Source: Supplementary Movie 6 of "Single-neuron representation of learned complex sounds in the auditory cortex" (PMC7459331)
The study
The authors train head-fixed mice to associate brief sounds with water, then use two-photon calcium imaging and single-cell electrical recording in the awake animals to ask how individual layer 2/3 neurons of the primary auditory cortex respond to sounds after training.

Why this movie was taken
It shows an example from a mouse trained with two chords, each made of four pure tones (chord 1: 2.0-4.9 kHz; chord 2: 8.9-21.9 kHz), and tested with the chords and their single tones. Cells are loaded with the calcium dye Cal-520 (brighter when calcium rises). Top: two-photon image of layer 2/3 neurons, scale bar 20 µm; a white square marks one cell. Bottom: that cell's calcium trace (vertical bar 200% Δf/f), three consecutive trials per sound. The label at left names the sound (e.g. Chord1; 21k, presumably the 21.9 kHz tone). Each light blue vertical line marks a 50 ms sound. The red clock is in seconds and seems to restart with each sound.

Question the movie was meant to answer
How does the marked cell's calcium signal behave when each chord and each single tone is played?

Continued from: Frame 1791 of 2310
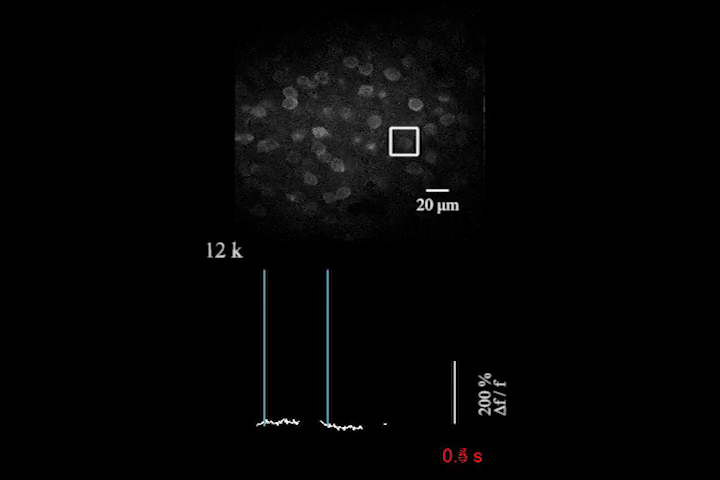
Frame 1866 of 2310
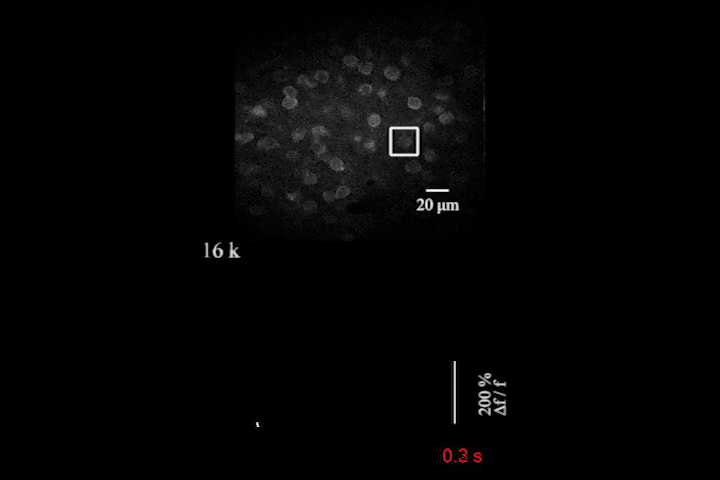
The marked neuron again fails to answer 12 kHz promptly, so a second chord 2 component evokes no time-locked burst in any of three trials. Its calcium runs flat at baseline for nearly 3 s after the third tone, then jumps by roughly 65% Δf/f and is already slipping back as the trial ends. That delay matches the cell's scattered late events after chord 1 and 2 kHz, so this is probably ongoing firing rather than a tone response.

Around the jump, the neuropil and many other somata brighten together, then dim by the start of the next block. This suggests a brief wave of shared cortical input, perhaps tied to arousal or movement, that carried this cell past threshold; a focus shift could contribute to the field-wide change. The burst also shows that the cell could still fire, so its silence after the tones is not lost excitability.

The 16 kHz block is at about 0.3 s, before its tone.

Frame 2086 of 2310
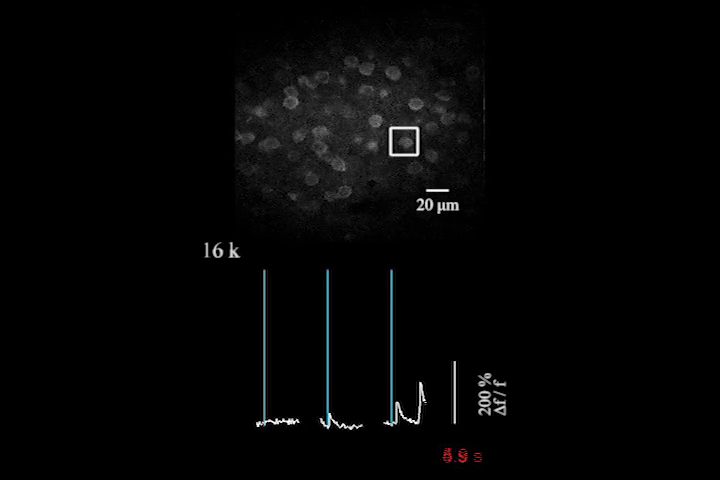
The marked neuron now gives its first hints of answering a single tone, 16 kHz, but weakly and unreliably. Its calcium stays flat after the first tone. At the second, calcium was falling from a slightly raised start, then steps up about 40% Δf/f almost at once. After the third, it rises about 70% within roughly 0.7 s and decays.

The neuropil rises by about 9-15% soon after all three tones, so 16 kHz reliably brings activity to this patch. The cell probably receives some of that excitation and occasionally crosses firing threshold, yet far less than with chord 2, which evoked 160-460% every time. The two rises differ in delay, and the third is no larger than some of the cell's spontaneous events, so chance timing remains possible.

A larger burst of about 130% follows some 3 s after the third tone, together with a close neighbour and a few more distant cells. It resembles the earlier unlocked events and shows that the cell could fire harder than it did to the tone. Chord 2's strength therefore seems to need summed inputs, unless its last component, near 21.9 kHz, drives the cell alone.

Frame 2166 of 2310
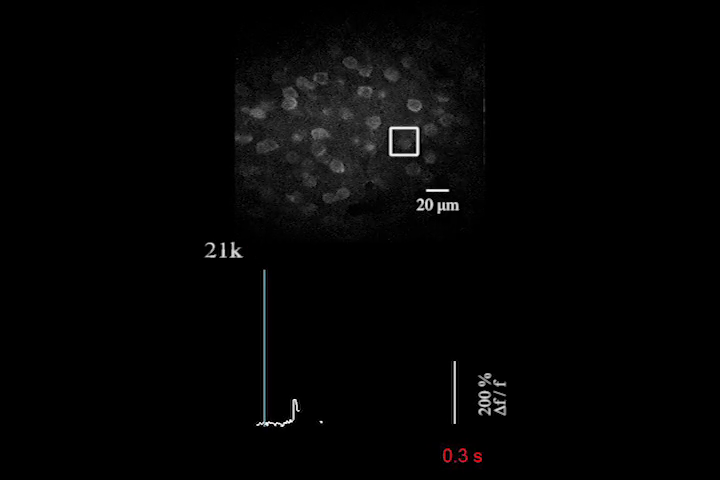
The marked neuron gives no prompt response to the first tone labelled 21k, the last untested component of chord 2. Its calcium stays within about 10% Δf/f of baseline for roughly 3 s after the tone, creeps up slightly, then jumps by about 80% around 3.5 s after the sound and loses about half of that before the trial ends. The soma had already dimmed from its late 16 kHz burst, so residual calcium is unlikely to have hidden a chord-sized response.

The long delay matches the earlier unlocked events, notably after chord 1 and 12 kHz. The neuropil rises by about a fifth over the same half second, and several neighbours brighten with the cell, so this is probably another wave of shared ongoing activity. The cell can therefore still fire, yet this tone did not make it do so promptly.

One failure weakens the idea that the highest tone alone drives the chord 2 response and favours summed inputs from several tones. The second trial is at 0.3 s, near baseline and before its tone, so reliability remains untested.

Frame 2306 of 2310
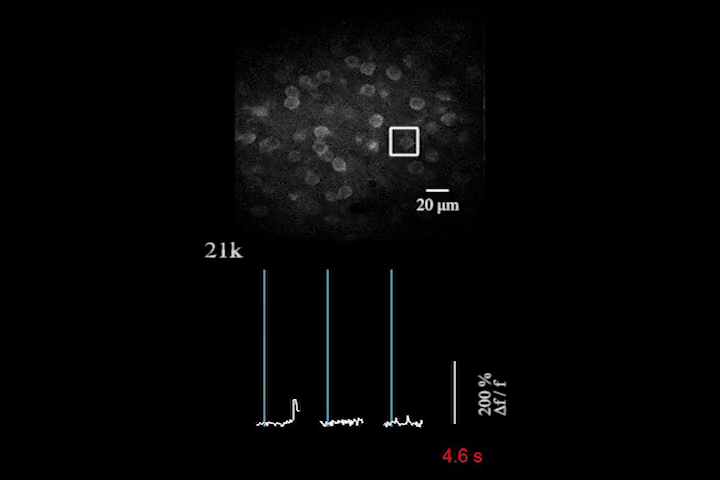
The marked neuron again fails to answer 21k, so chord 2's last component evokes no prompt burst in three trials. After the second tone its calcium only flickers by about 10-20% Δf/f. The third trial has a blip of roughly 25% some 2 s after the tone, too late to be a convincing response; several neighbours and the neuropil brighten around then too.

The chord 2 response of 160-460% is therefore not inherited from one tone. Across 24 single-tone trials, only two modest, possibly chance rises followed a tone promptly, both at 16 kHz. Yet the neuropil rose by about 3-15% after every one of the twelve chord 2 tones, so each tone probably reaches this patch and the marked cell stays below threshold. It behaves as a selective combination detector, perhaps helped by dendritic or recurrent amplification that this dye signal cannot reveal. In other work, some layer 2/3 cells of mouse auditory cortex answer single tones weakly but particular pairs strongly (PMC10175507). Chord 1 was also trained yet failed, so a chord alone is not enough.

Three repeats in separate blocks leave drifting arousal or adaptation possible, the chord may have been louder overall, and without pre-training data the movie cannot show that learning created this preference.

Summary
The marked layer 2/3 neuron rests quietly, fires sparse unprompted bursts, and answers one learned chord far more strongly than any of its parts. Cal-520 reports bursts well but may miss single spikes and subthreshold input.

During chord 1 (to frame 291) the cell fires only once, about 3.5 s after the first sound. Chord 2 (about frames 291-511) evokes prompt rises of roughly 280, 460 and 160% Δf/f, with calcium clearing over the next seconds. Chord 1's tones (frames 511-1411) evoke nothing prompt, nor do 8.9 and 12 kHz (to frame 1866). At 16 kHz (to frame 2086) two of three trials show modest rises of 40-70%. The 21k tone (to frame 2306) gives no prompt response.

Late bursts appear after chord 1 and after the 2, 3.6, 12, 16 and 21 kHz tones, usually as neighbours or neuropil also brighten, so the cell stays excitable throughout. The neuropil rises soon after chord 2 and after each of its tones, but not consistently after the low tones. The simplest model is that chord 2's tones bring individually weak inputs that together cross firing threshold, perhaps with dendritic or recurrent amplification.

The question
The marked cell's calcium rises promptly in all three chord 2 trials (frames 366 and 511) and in no chord 1 trial (frames 176 and 291). No single tone reproduces the chord 2 response: 22 of 24 tone trials show no clear prompt rise (for example frames 591, 741, 1411, 1641, 1866 and 2306). The two exceptions, both at 16 kHz (frame 2086), are far smaller than the chord responses and may be chance.

The movie answers the descriptive question clearly for this cell, with a caveat for 16 kHz. It only partly supports combination selectivity, because sounds came in separate blocks and loudness is not shown. It cannot show that training caused the preference.

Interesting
1. Late bursts mostly come about 3-4 s after a sound (frames 176, 591, 1185, 1866, 2086, 2166), usually with other cells or the neuropil. They could be spontaneous, or reflect movement, licking or expected reward in a water-trained mouse. In the authors' licking movie of a chord-trained mouse, licking follows both chords within about a second, so licking alone would hardly explain a prompt response to chord 2 only. The late timing is only suggestive, since one burst came at about 2 s and most trials lack them. Filming licking, whisking and pupil, with silent trials, would test this.

2. The high tones seem to reach this patch without firing the cell: neuropil rises by about 3-15% after all twelve chord 2 tones and averages no change after twelve low tones. Confidence is moderate, since neuropil pools many sources and the blocks were not interleaved. The 16 kHz tone may supply the strongest single input, with low confidence. Whole-cell recording of tone-evoked potentials, and chords with one tone removed, would show which tones are necessary and whether inputs sum linearly or more than linearly.

3. Chord 2 recruits a small core of partners, two neurons that answer all three presentations, plus others that join only sometimes (frames 309, 385 and 461). One core cell also brightens after 8.9 kHz, unlike the marked cell, so partners may reach the chord by different routes. Shared waves, as after 12 kHz (frame 1849), sometimes carry the marked cell along and sometimes do not (frame 1237). Motion-corrected traces from all cells, over many randomly ordered trials, would separate tuning from shared drive.

